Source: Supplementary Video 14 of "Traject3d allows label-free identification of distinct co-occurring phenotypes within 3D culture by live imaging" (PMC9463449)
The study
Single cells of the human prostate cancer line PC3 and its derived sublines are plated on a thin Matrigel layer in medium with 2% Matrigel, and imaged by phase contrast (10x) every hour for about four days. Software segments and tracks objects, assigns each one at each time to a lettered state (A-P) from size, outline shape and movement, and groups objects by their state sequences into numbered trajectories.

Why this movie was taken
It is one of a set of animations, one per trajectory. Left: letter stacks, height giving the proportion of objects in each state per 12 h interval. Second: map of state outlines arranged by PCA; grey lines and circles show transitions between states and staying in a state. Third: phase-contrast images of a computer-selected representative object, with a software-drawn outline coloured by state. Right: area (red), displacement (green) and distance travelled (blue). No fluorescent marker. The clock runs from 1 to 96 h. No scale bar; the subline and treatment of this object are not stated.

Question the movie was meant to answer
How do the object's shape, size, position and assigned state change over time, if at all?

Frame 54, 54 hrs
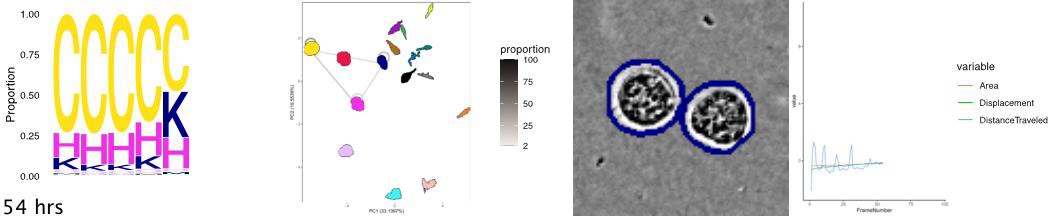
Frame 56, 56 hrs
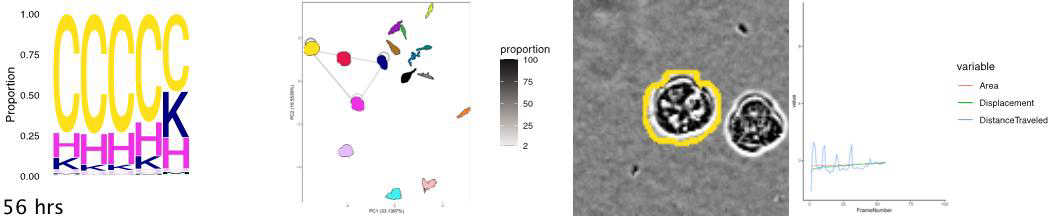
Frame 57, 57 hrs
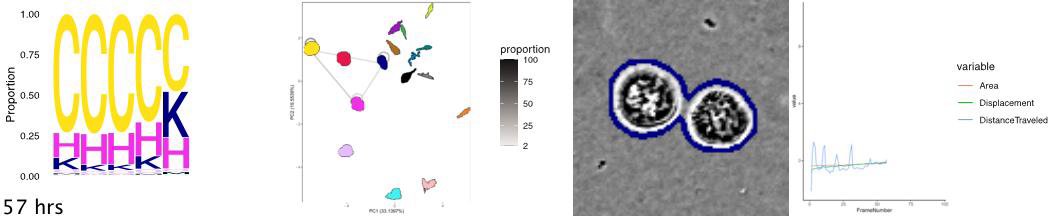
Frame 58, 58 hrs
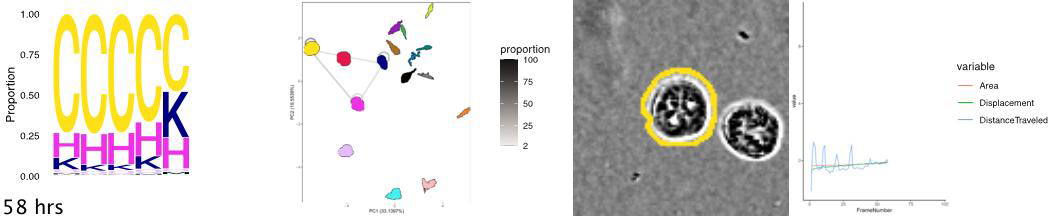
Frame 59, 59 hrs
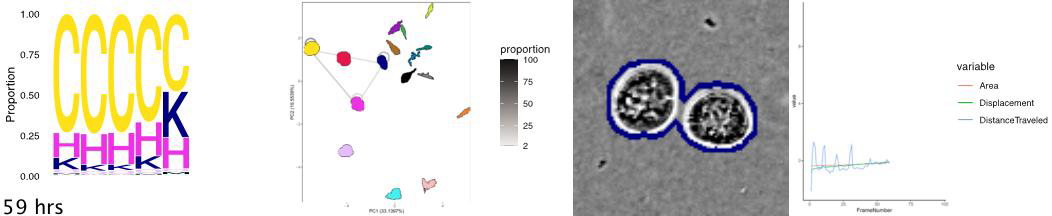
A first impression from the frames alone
One sector of the neighbour repeatedly destabilises before it becomes the protruding front. Frames: the neighbour's far lower margin is flattened or notched at 54-55 h, carries the dark side lobe at 67-68 h, is marked off by a cleft at 77 h, and gives rise to ragged edges and processes at 79 and 87 h. It rounds up between these events. Inference: a weakly held or leader-like cell, or a locally softer or more adhesive patch of matrix, may persist there. On this reading the recaptured lobe was an early failed breakout rather than an unrelated bulge. Leader cells are established in collective invasion, but a prior reversible lobe marking the later exit site is not explained by the background. One cluster and possible internal rotation limit confidence.

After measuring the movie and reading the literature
Early bulge not shown to mark protrusion site
In the one cancer-cell cluster available, a brief bulge and later spiky processes both lie on the outer side, but the cluster also changes shape in other directions and the match in direction is no closer than chance would often give.

The claim cannot be properly tested here: there is one cluster, the lobe cell cannot be followed, and matrix mechanics are not measured. The one test that could be run, angular match against chance, did not favour it.

Of four steps claimed, two are clear. At 67-68 h a dark round lobe with its own halo stands out at the lower right, about 16-20% above the cluster's median radius, and is nearly gone an hour later. From 78 h the free margin is ragged and processes extend. At 77 h there is a bright line near the rim but only a 5% sector change. At 54-55 h the sector is 0 to -2% from round, and the notch is mostly a dent in the software outline.

The same cluster also bulges or elongates towards the upper right at 26-28, 44 and 71 h, and shows a top lobe at 56 h. Only 13 of 36 bulged frames point to the lower right. The late front is broad: 14 of 31 outline spikes are below horizontal and 17 above, from -75 to +69 degrees. The three longest processes lie at about +15 degrees, the lobe at about +50. A random lobe angle on the free arc would match as well in 23-43% of cases. Contact with the other cluster builds in some agreement.

Three things count against my reading or weaken it. Several small bulges at 57-65 h point to +5 to +30 degrees, near the later processes, though the mask is clipped there. The largest bulge is on the outer side. In Trajectory 18 a lobe stays mostly in one sector from 55 to 91 h, so a sector can stay lobed; yet that cluster is round at 96 h with no front. Trajectory 13 also lobes and does not break out. Lobes without breakout were thus seen in 2 of 5 other movies; lobe followed by exit at the same angle in none, with no suitable cluster to test it.

Interior texture does not persist from hour to hour, although an artificial rotation is recovered.

I infer ordinary rim rearrangement followed by a separate switch to protrusion on the free side. The cause of either is untested. The paper does not discuss it; Supplementary Fig. 11B shows this object at 60, 72 and 84 h, missing the lobe, and Figs 3, 5 and 6 give Trajectory 14 only as a frequency row. The nearest study, in breast cancer spheroids, already links early regional compaction and reversible protrusions to later invasive branches.

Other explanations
(1) Persistent leader-like cell or soft/adhesive patch (first reader): about 10%. For: lobe at +50 deg and processes at +15 deg on the same outer half; 57-65 h bulges at +5..+30 deg; a long-lasting lobe sector in Trajectory 18 shows that persistence is possible. Against: 35-40 deg mismatch, chance-level match, other directions, front spread over -75..+69 deg, no cell identity, no mechanics.
(2) Contact polarity or geometry: the tracked cluster at about 194 deg blocks one side, so events fall on the free side: about 20%, compatible with the best reading. For: long processes lie opposite the contact. Against: the tracked cluster, or a cell beneath it, later sends a process lower left; no uncontacted copy of this cluster to compare.
(3) Segmentation artefact: explains most of the 55 h notch and many small outline dents, not the 67-68 h lobe, which has its own dark body and halo in raw pixels.
(4) External cue beyond the crop: about 5%, not testable.

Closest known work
Nearest opened: PMC13768457 (passages), MDA-MB-231 spheroids: peripheral aggregates compact (9/9 spheroids with aggregates) in regions later associated with invasive protrusions; transient protrusions extend, retract and merge into fewer dominant ones. Same: early regional shape change before a front there, reversible protrusions. Differs: breast line, collagen/BME, large spheroids. What is left as new: only a reversible lobe in a small PC3 cluster foretelling the exit angle, and that is not shown here.
PMC3554680 (passages): PC3 clusters in Matrigel migrate collectively and persistently; its authors state that N-cadherin limits protrusion to leader cells. No early lobe.
PMC8394122 (passages): MCF10A microspikes as precursors of elongated protrusions; subcellular scale.
PMC8070162 (abstract opening only): local basement membrane disruption as first step of invasion. PMC10903482 (abstract opening only): rotation in organoid alveoli.

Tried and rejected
Interior rotation tracking: no persistence between hours, control rotation recovered. Outline notches as events: many do not match the halo. Automatic bulge count in other movies from the dark body: flagged 49 of 77 frames in Trajectory 18, 31 of 77 in Trajectory 13 and 16 of 77 in Trajectory 15, but it also gave a 27% bulge at 96 h in Trajectory 18, which is round by eye. It over-calls and uses a different boundary from the main measurement, so its counts are not used; only the angles of the lobes that are also visible are. Trajectory 19 as a breakout comparison: its right object looks fragmented and shrinking.

